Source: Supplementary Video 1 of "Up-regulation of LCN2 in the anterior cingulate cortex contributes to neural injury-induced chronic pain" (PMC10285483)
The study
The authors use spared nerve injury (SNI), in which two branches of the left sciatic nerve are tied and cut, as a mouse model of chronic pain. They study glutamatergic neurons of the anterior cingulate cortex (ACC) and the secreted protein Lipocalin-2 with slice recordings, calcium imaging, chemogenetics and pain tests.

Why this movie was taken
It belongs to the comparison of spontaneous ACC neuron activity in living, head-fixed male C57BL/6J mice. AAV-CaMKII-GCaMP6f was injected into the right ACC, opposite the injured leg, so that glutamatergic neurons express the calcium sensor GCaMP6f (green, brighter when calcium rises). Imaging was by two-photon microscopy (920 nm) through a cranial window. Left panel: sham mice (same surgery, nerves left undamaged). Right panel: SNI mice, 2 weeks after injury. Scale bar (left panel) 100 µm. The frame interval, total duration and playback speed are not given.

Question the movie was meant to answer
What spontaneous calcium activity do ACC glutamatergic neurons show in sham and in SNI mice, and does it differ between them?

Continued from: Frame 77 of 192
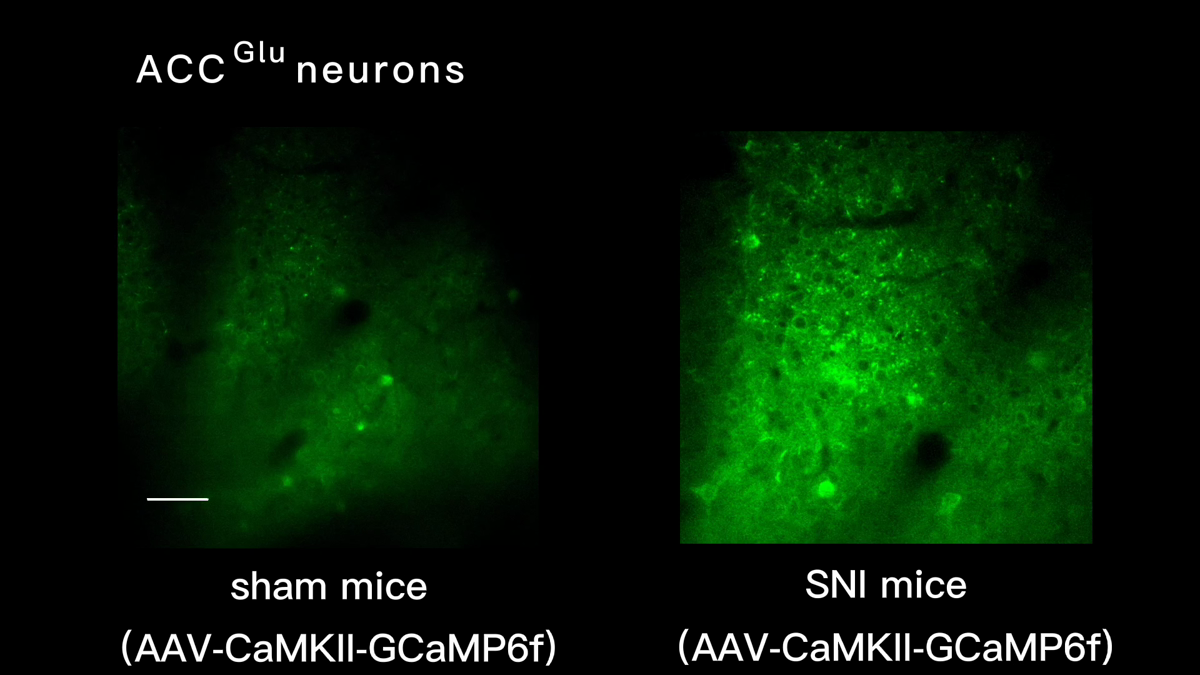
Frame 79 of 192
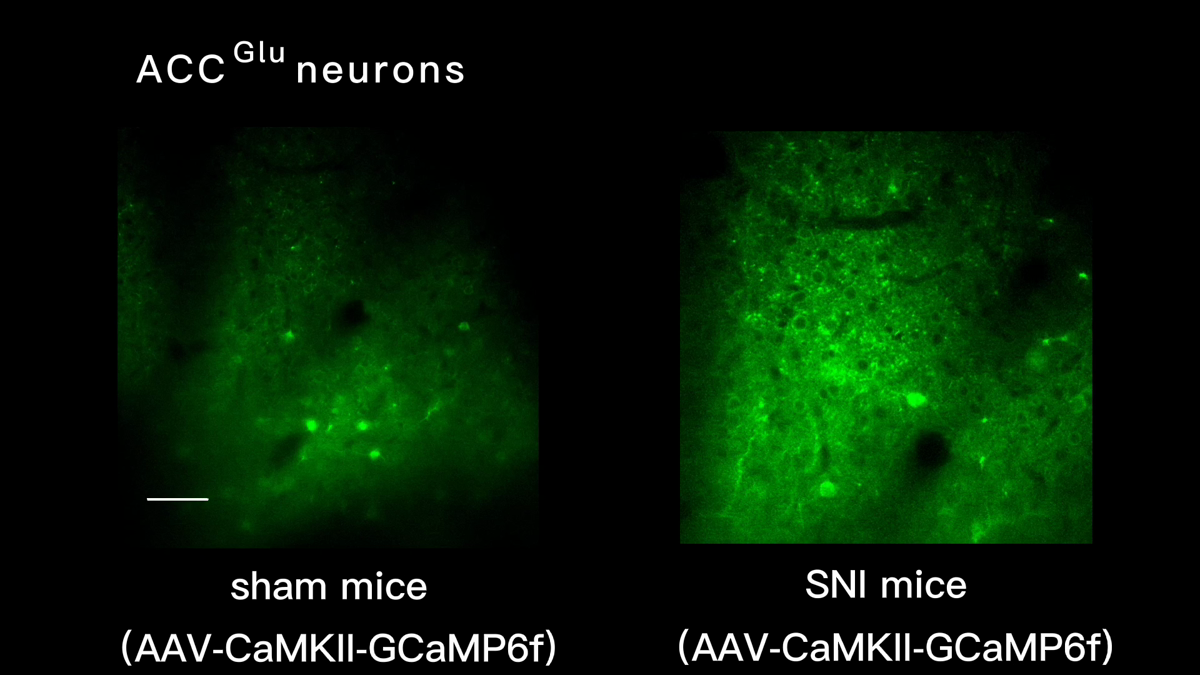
Sham glutamatergic neurons now show one of their fuller episodes: three compact cells above and beside the lower vessel are strongly loaded with calcium together, amid brighter neuropil, while the long-persistent cell disappears. One of the three was already lit and brightens; the other two are new, and the lowest carries thin neurites. A branched process nearby, probably a dendrite, and a soma on the near side of the upper vessel also appear. Shared local input could explain the cluster, but the upper vessel's outline and the surrounding texture change in the same step, so a focal shift may have exposed some cells and hidden the persistent one. Sham has again recruited several bright cells at once, as it did near the start.

In SNI cortex, the newly exposed near-side cell by the round vessel flares until it looks filled as the deep soma dims, consistent with one burst growing while another wanes. The bright flank soma and two pale cells vanish as long, thin processes appear. Most resting rings now keep their pattern apart from a small sideways slide, so calcium entry and clearance explain more of this turnover than another change of depth.

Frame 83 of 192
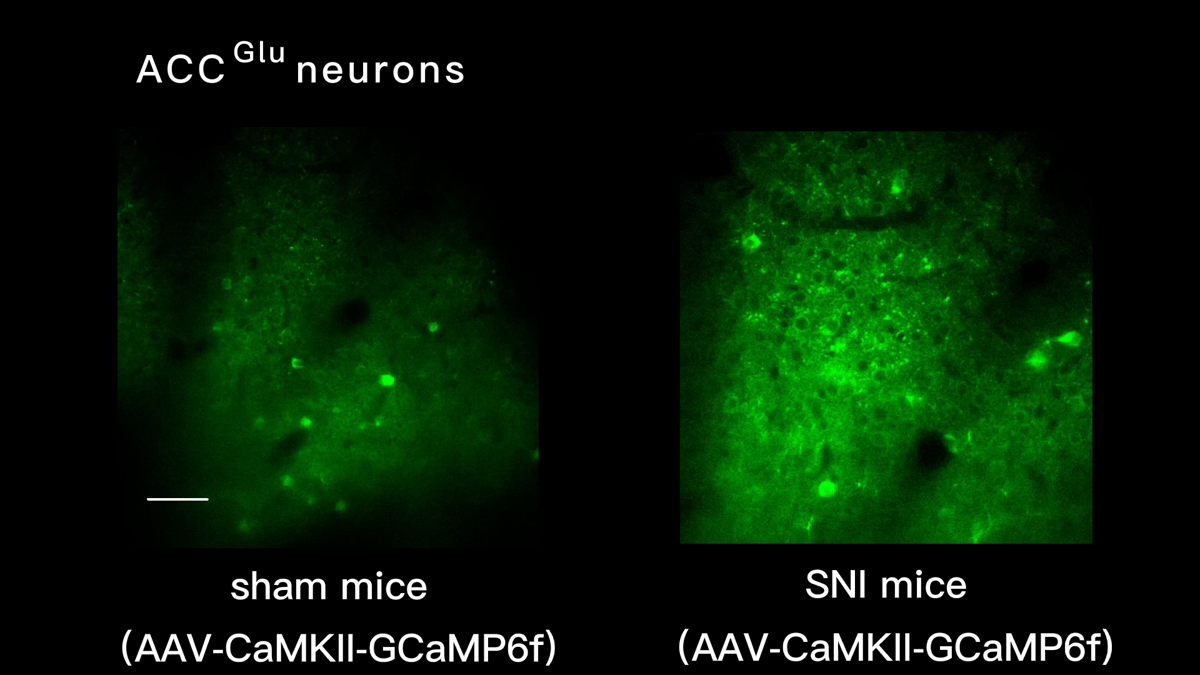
Calcium activity in the SNI cortex passes back to the deep soma. It first sinks almost to silence, then fires hard enough to look filled, while the near-side cell by the round vessel fades stepwise to a remnant as its burst ends. With the deep soma's flare, a ring-shaped soma off the end of the horizontal vessel and a thin process on the far side of the round vessel light up. Two neighbours at the field's flank load differently: one soma brightens early and holds, the elongated one flares only at the end. Most resting rings and the vessels hold their positions during this last flare, so calcium entry explains it better than a focal shift. Shared input could recruit these cells together, but one coincidence cannot show it.

In sham cortex, the earlier trio gives way in one step to a strongly loaded cell below the upper vessel, possibly the persistent one returning, with several weaker cells. The near-identical images that follow say nothing about how long they fired.

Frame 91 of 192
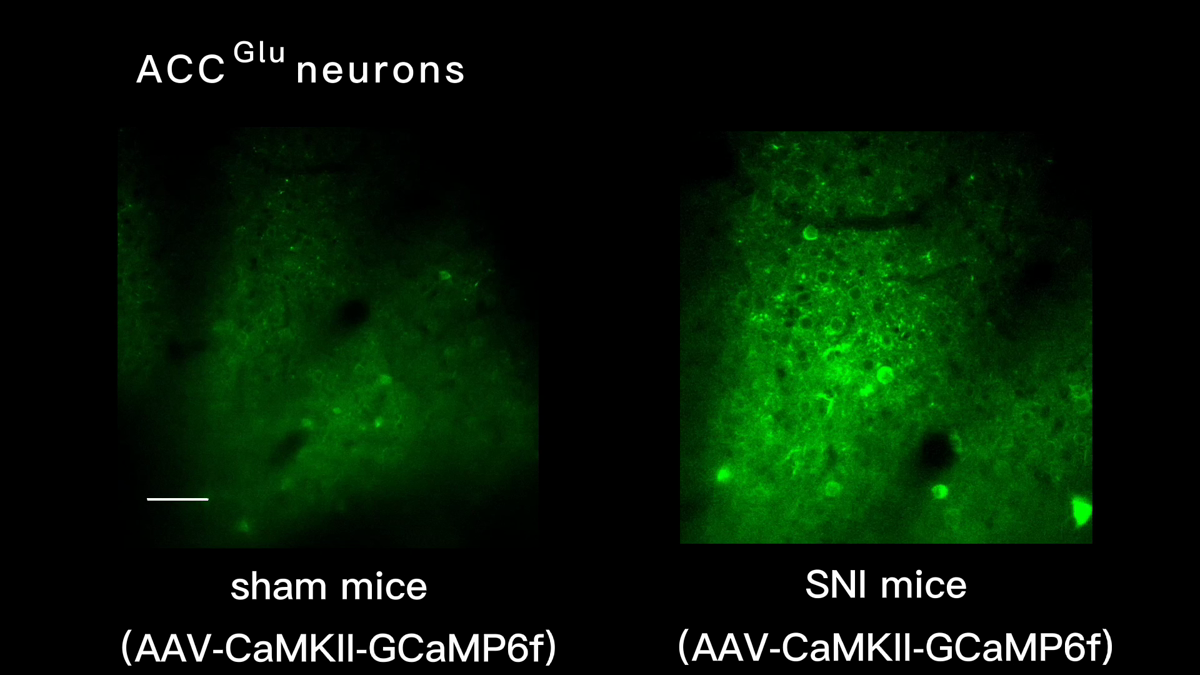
The SNI neurons hand activity on again while the deep soma keeps firing. It stays heavily loaded as two cells on the near side of the round vessel light together, joined in the image by a thin process, probably a neurite of one of them; this does not prove a synapse. They go dark as the cell hugging the vessel's far side flares. The flank pair meanwhile fades in steps, as expected when spiking wanes and calcium is cleared.

Then, in one large step, the deep soma drops to a faint ring and the pattern of resting rings returns to what it was before the tissue moved. A central ring-shaped soma, a cell below the round vessel, a flank soma and a large soma at the field's edge are bright, and the horizontal-vessel soma is faintly loaded. Because the earlier plane has come back, the reappearance of the horizontal-vessel soma and the loss of the flank pair cannot be read as an exchange of firing. The deep soma is visible in both planes, so its burst has probably ended.

Sham neurons fall almost silent in one step, and only a few cells then brighten weakly. The contrast is strong here, but the SNI field was imaged at another depth for part of it, and sham has had fuller episodes.

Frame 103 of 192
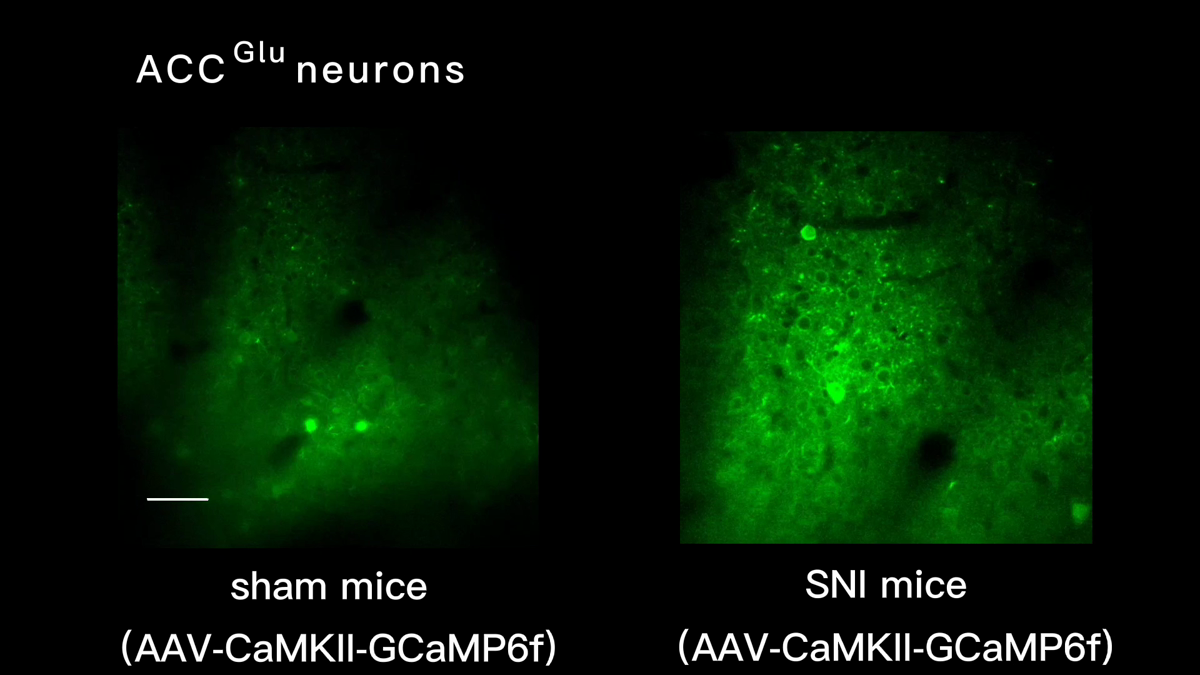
A central SNI neuron has now fired the strongest burst near the middle of this field. It first shows as a ring, fades, then fills with calcium along with several radiating dendrites, so the burst probably reached the dendrites through back-propagating spikes, synaptic input, or both. The dendrites then dim while the soma stays bright, as expected if thin processes with more membrane per volume clear calcium faster, though a slight focal shift could also hide them.

Before this, the central pair and the cell below the round vessel had gone quiet while the edge soma stayed loaded, then faded, partly recovered and faded again. A soma near the small vessel flares only briefly. The horizontal-vessel soma fades and returns repeatedly, now strongly loaded, while the deep soma stays weak or silent; each may simply follow its own course.

Sham cortex sinks towards silence, then one cell and finally two compact cells above the lower vessel light strongly, the pair amid brighter neuropil. The upper vessel's outline changes as the pair appears, so depth may contribute. Sham neurons therefore also produce large transients, but fewer cells do so here.

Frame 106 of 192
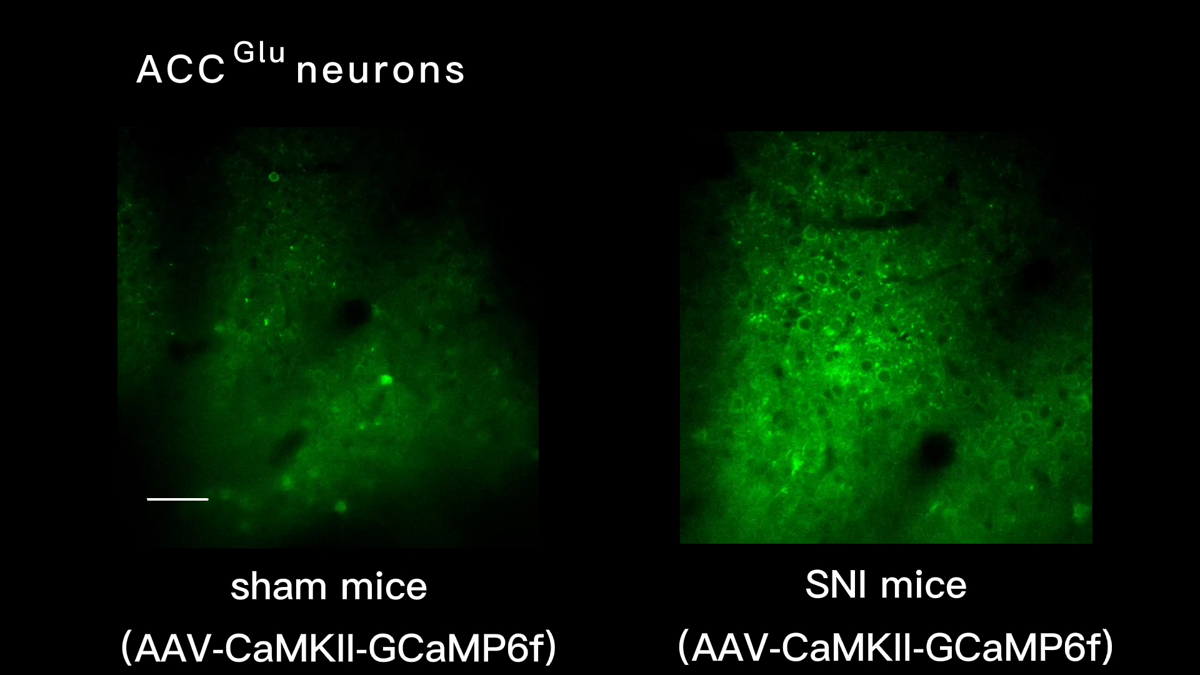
The strongest SNI bursts end here without a comparable one replacing them. The horizontal-vessel soma drops to a faint resting ring still in place, as expected when spiking stops and calcium is cleared. The central neuron fades completely into the neuropil; the major vessels hold their outlines, so its burst has probably ended too, though small changes in surrounding rings allow some focal shift. The edge soma stays modestly loaded, and only a small irregular element deeper in the field brightens. No strong deep-soma burst follows, so the end of one cell's burst does not release the other, and nothing here points to mutual inhibition between them.

Sham neurons change turns in one step: the pair above the lower vessel goes dark as its neuropil dims, while a cell below the upper vessel fires strongly and weaker cells light near both ends of the field, one as a ring. A slight change in the upper vessel's outline means focus may contribute. Sham briefly has the brighter soma, so single moments cannot rank the animals.

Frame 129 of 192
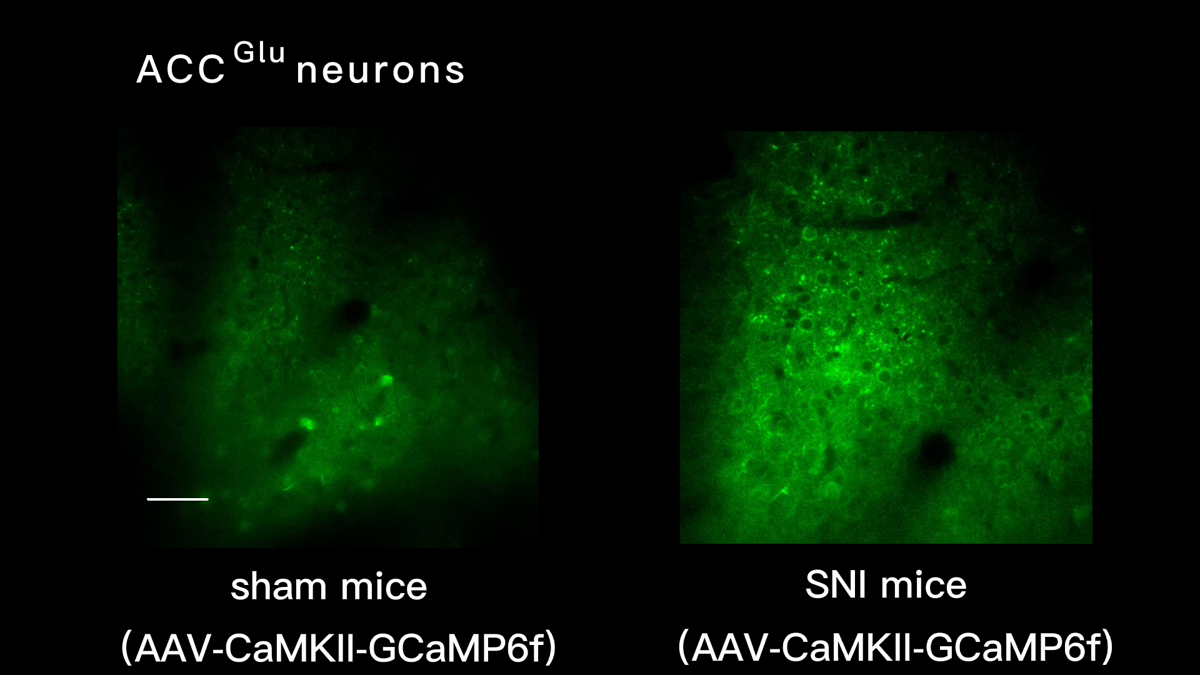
The horizontal-vessel soma in SNI cortex fires two episodes strong enough to look filled. The first spans two successive images, then subsides to a ring and disappears, as expected if calcium is cleared once spiking stops. After a lull it fires again together with the branched neighbour of the deep soma, and has now dropped back to a faint ring. Central resting rings keep their pattern throughout, so a focal shift is not needed to explain these losses. The deep soma shows no strong burst around either episode. The edge soma brightens as the first one wanes, then vanishes; brief elements light on both sides of the round vessel, and only a small branched process, probably a dendrite, stands out at the end.

Sham neurons are comparatively lively. The lower-vessel cell and its partner light, go dark and return, joined briefly by a strongly filled cell beside the upper vessel. The cell below that vessel mostly brightens when they are dark, but all three are now visible together, so neither exclusion nor inhibition is required; changing vessel outlines suggest depth contributes. Late here, sham has the brighter somata, so large transients are not unique to SNI.

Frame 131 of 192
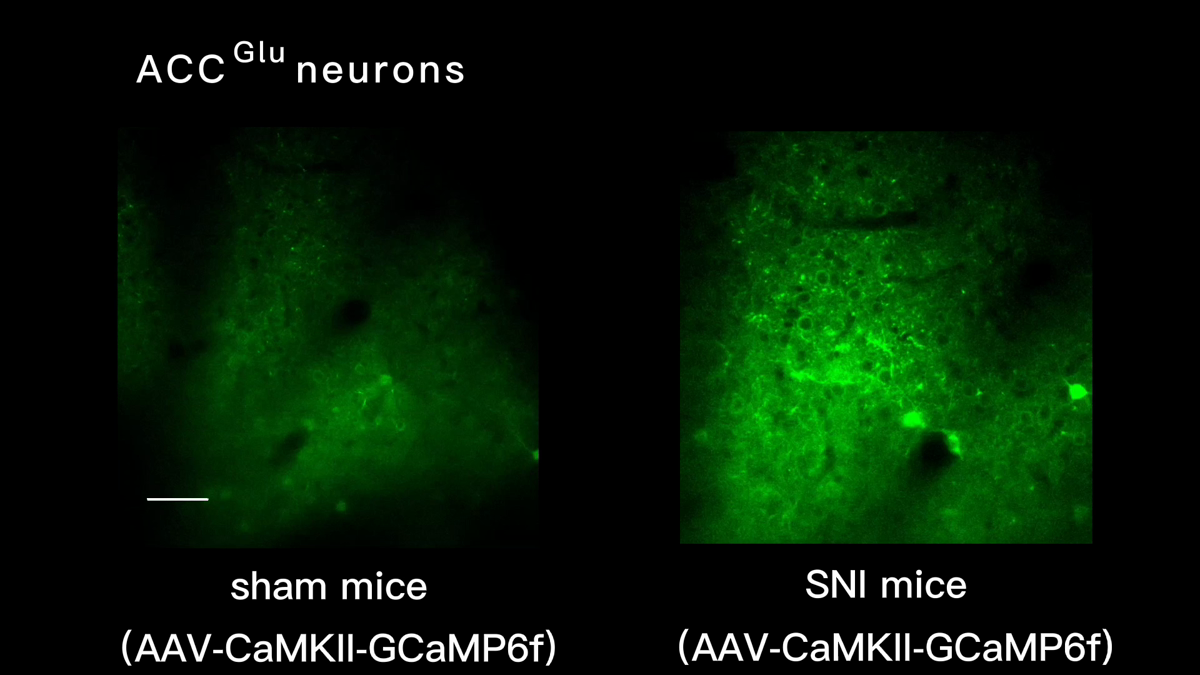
Several SNI neurons become heavily loaded with calcium together, ending the lull. A soma at the field's edge and a cell on the near side of the round vessel look filled, while another cell hugs the vessel's far side. Bright processes spread through the central neuropil, probably dendrites and axons carrying spike- or synapse-driven calcium. The silent resting rings keep their pattern, so the tissue has stayed in plane and this is a real joint episode rather than cells brought into focus. These same three somata lit together once before, near the start, and the two vessel cells have shared another burst, so common excitatory input is plausible; all three also fire apart, and a few coincidences cannot show that they are connected. The horizontal-vessel soma's faint ring and the small branched process fade at the same step, as expected if their calcium has cleared.

Sham activity first broadens, as several compact cells light weakly around the lower vessel while the brighter ones dim. Most then go dark, leaving one faint soma with fine neurites, a small cell below it and a new element at the field's edge. The brighter somata are again in SNI, reversing the balance of a moment ago.

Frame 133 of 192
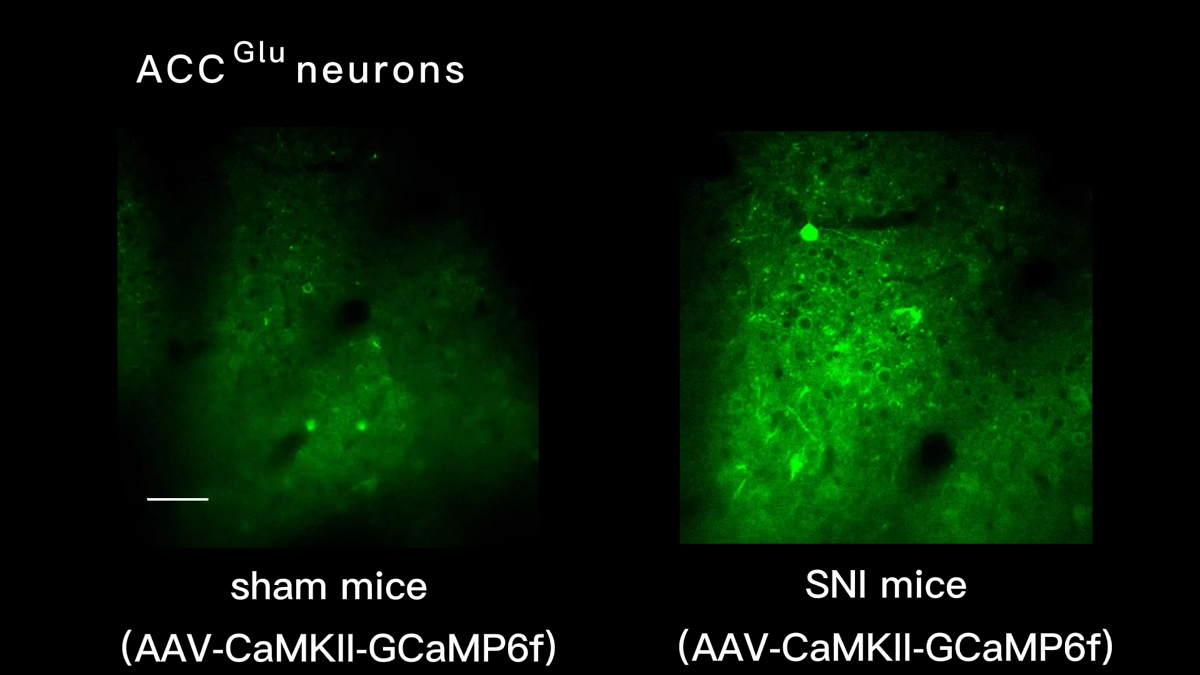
The SNI neurons hand activity to a completely different set. The edge soma and both cells beside the round vessel drop to faint remnants or darkness, and the central processes dim with them. The horizontal-vessel soma, meanwhile, fires hard enough to look filled, and thin processes alongside the vessel, probably its dendrites, load with calcium. An irregular cell on the flank also brightens, as does the tapered cell beside the deep soma, the branched neighbour of earlier bursts, near a long process. The resting rings keep their positions and pattern, so calcium entry and clearance explain this exchange. The abruptness suggests that images are skipped, so burst onset cannot be timed. Separate ensembles driven by different inputs would fit, but so would independent bursting.

Sham neurons change turns first: the faint soma, its lower neighbour and the edge element vanish, while the recurring pair above the lower vessel lights again, with a small ring and a short process near the upper vessel. Their repeated pairing is suggestive of shared input, but these transients remain smaller than the SNI flare.

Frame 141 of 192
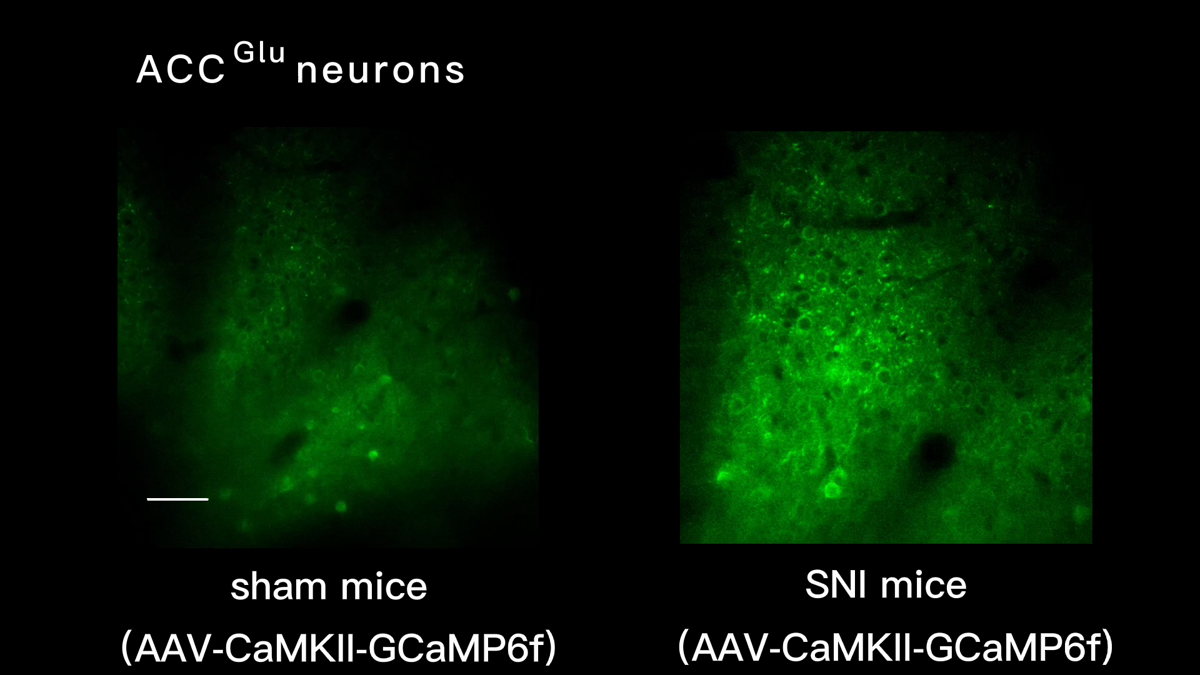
The SNI neurons end their strong bursts one after another, leaving a near-lull and then weaker activity elsewhere. The horizontal-vessel soma outlasts the irregular flank cell. As the flank cell darkens, a soma at the field's edge beyond the round vessel flares with short processes nearby, probably neurites. Both bright somata then fall: the edge cell to a faint remnant, the horizontal-vessel cell to a weak ring around a dark nucleus, consistent with calcium clearance after spiking. That ring means its filled look was probably image saturation, not GCaMP in the nucleus. The tapered cell vanishes and partly returns while the resting rings stay unchanged, so it has probably fired again. Finally, the deep soma and a smaller ring-shaped soma touching it load modestly together, with another soma at the field's opposite edge; the deep soma shows its dark nucleus, so this is a much weaker burst than its early ones.

Sham neurons rotate faster through smaller groups: the pair above the lower vessel splits, and activity ends spread over several compact, weakly loaded cells. Sham now has at least as many active cells, so any SNI excess here lies in burst size, not constant recruitment.

